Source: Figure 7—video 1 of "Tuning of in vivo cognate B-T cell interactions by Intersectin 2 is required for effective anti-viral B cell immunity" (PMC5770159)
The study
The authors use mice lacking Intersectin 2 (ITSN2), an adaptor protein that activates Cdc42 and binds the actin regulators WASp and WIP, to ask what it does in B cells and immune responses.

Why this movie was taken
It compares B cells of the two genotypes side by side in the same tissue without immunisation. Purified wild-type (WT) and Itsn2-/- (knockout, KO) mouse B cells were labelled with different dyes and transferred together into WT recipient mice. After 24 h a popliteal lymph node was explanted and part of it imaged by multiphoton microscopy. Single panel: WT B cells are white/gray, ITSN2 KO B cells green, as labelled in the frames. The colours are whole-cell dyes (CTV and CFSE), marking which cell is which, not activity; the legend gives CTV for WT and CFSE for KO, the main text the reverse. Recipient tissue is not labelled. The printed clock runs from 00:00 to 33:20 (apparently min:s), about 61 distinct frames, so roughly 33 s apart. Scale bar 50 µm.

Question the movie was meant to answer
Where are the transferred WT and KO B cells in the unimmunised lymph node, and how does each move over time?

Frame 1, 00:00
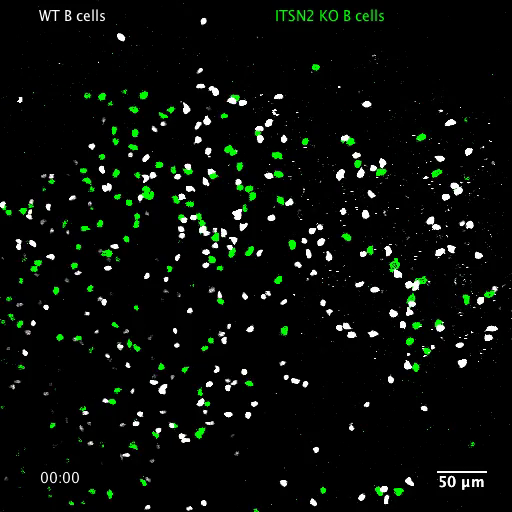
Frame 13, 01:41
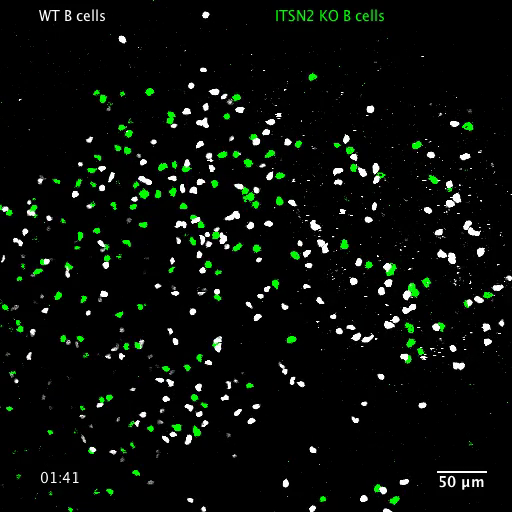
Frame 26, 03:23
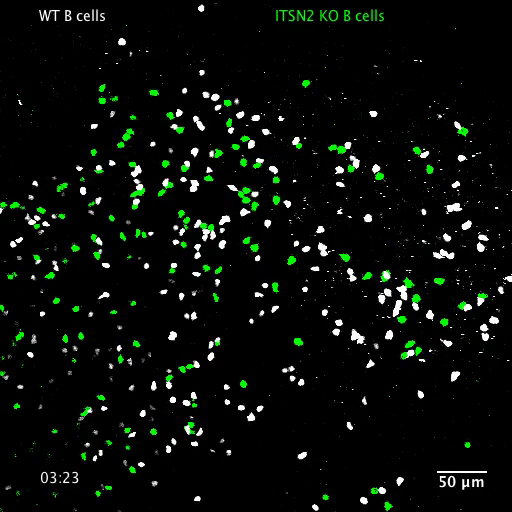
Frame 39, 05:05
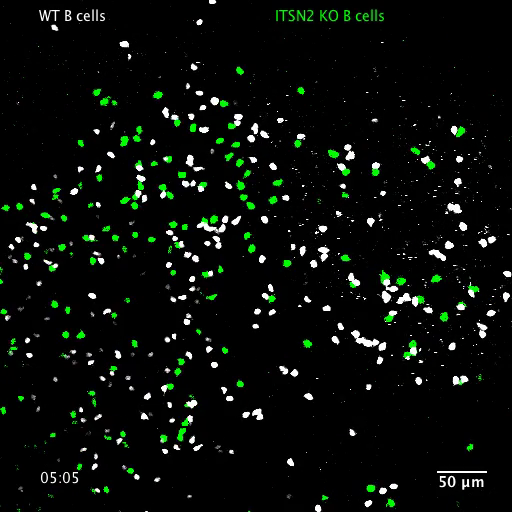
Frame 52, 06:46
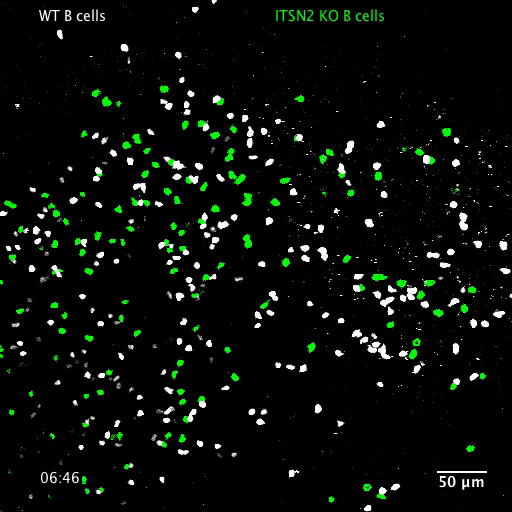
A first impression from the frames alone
B cells of both genotypes fill the nearly empty upper fringe, with WT cells there first and KO cells later. Seen: the fringe holds about three cells at the start, all WT. KO cells are there by about 10:10-11:18. It holds about seventeen cells at the end, seven of them KO. The notes' tracks cross outward 15 times and inward 3. Established: resting follicular B cells are usually described as near-random walkers, so a sustained outward bias with no antigen is not expected. Inference: a chemokine, oxysterol or lipid cue, a stromal path, or a response to explantation could bias crawling. KO cells arriving second could be a delay or simply chance, given the small starting number.

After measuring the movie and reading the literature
B cells spread into a sparse lymph-node fringe
In one resting lymph node kept outside the body, normal and ITSN2-lacking B cells moved into a nearly empty strip above one B-cell group over half an hour; random crawling out of a crowd would give roughly a third to a half of the increase, the cause of the rest is untested, and the order in which the two types arrived looks like chance.

B cells in a resting lymph node crawl about within follicles. This movie follows transferred normal and ITSN2-lacking B cells for 33 minutes in one explanted node. The first reader saw both kinds fill a nearly empty strip above the left-hand group, normal cells first, and suggested a guiding cue. The tests that would settle a cue, namely 3D tracking, repeat nodes and labelled stroma or capsule, cannot be run here, and the paper's other movie shows no margin.

The filling is seen. In 60 distinct frames the strip goes from three cells, all normal, to 12-14, six of them knockout. Tracks cross outward ten times and inward twice at one line, 12 and none at another, and nine each way deeper in. Net drift does not explain it: immobile specks there sink and then rise, ending near their start. But the tissue deforms, the vertical motion of the two genotypes is correlated, and many normal-cell tracks begin or end inside the strip, so entry from other depths is possible.

How much would random crawling give? Walks rebuilt from the movie's own tracks supply about 3.5-5 of the 9-11 added cells, a third to a half. The number of outward crossings fits this; the lack of returns at 12:0 does not (P=0.02 or less). Drift-corrected outward speed, 0.40-0.45 µm per frame, exceeds the 0.16 that persistence alone predicts. Against a cue, the strip was picked after viewing: among 91 equal boxes its surplus has field-wide P=0.096, and the surplus is absent in one of five 20-frame windows. My test is also weak, detecting an added 0.4 µm-per-frame bias only 38% of the time, and the model fails badly in the lower left, where cell numbers nearly double, probably through depth or brightness change. So neither a cue nor plain random spreading is established.

The order of arrival carries no detectable genotype information. One knockout cell is in the same upper strip at frame 1, just outside the box. Knockout cells enter at 04:31, within the chance range, and three normal outermost cells would occur one time in five.

The source paper states random-walk behaviour and equal homing and plots speed, straightness and fixed position, not the margin. Drift and short recordings are known to mimic directed migration, and stromal CXCL13 guidance has been proposed. What is new is one count at one margin, partly ordinary, with a surplus of untested cause.

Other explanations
(1) Local directional guidance (stromal path, chemokine, lipid or explant cue), about 0.25. For: 12:0 at y=90, outward speed above persistence alone, surplus of about 5 cells; loose mixed-genotype files near x 210, y 40-130 at the end (seen by eye, not tested). Against: 1 margin of 1 node, chosen after viewing; field-wide P=0.096; in 20-frame windows the surplus is significant from starts 0 and 30 (P 0.015, 0.019), borderline from 10 and 38 (0.06), and absent from 20 (0.44). (2) Tissue deformation or cells entering from other depths, about 0.25. For: WT and KO vertical motion correlate (r=0.68), specks move differently by region; 13 WT and 2 KO tracks begin inside the strip and 14 WT and 1 KO end there, so the WT gain rests on incomplete tracks; lower-left counts rise from 23 to 41 per frame, which the 2D null cannot explain and which points to depth or brightness change there. Against: upper-left net speck shift near zero; fringe cell area only 35 to 43 px; 4 of 6 KO gained were seen crossing. (3) Uneven permissiveness: the upper right fringe (1-2 cells at the end against about 4) and upper-left corner (0 against 2) do not fill, though neither shortfall is significant (P 0.05-0.11); compatible with either account. (4) KO delay, about 0.05.

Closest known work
Nearest in kind: PMC4334969 (passages opened), T cells in uninflamed nodes: shows drift and limited recordings mimic directed migration, and uses passive specks to correct it. Same problem; differs in cell type and has no margin-filling count in the passages read. PMC5770159 (opened): same cells, random walk stated, margin not analysed. PMC7376062 (opened): CXCL13+ reticular network, including outer follicle, proposed as B-cell guidance, largely modelling and biochemistry. PMC9627044 (opened): intravital speed, turning and motility of transferred B cells in popliteal follicles; not margin flux. PMC9072412 and PMC3447944 (search abstracts only): S1P-guided germinal-centre-derived B cells in the subcapsular sinus; lymphocyte transit as random walks. Left as new: only the count of margin filling in this one movie, and its unexplained surplus.

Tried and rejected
Net drift as sole cause. The 6 px upward drift allowance, which raises P to 0.04 (0.21 in the wide strip), is not supported by the measured net of about -1 px and is not relied on. My earlier wording 'half or more, and the whole crossing imbalance, need no cue' was too strong: the share is about a third to a half and the null does not give 12:0. Outward movement at every margin: not found; lower-left margin cells move outward raw only in the first half and speck-corrected only in the second, so they are no firm support. Lower-left band: 8-9 WT but 1 KO at the end, total not significant (P 0.10-0.15). Duplicate frames removed. Limits: 2D, broken tracks, unknown slab thickness, null ignores z exchange and cells from outside the view.

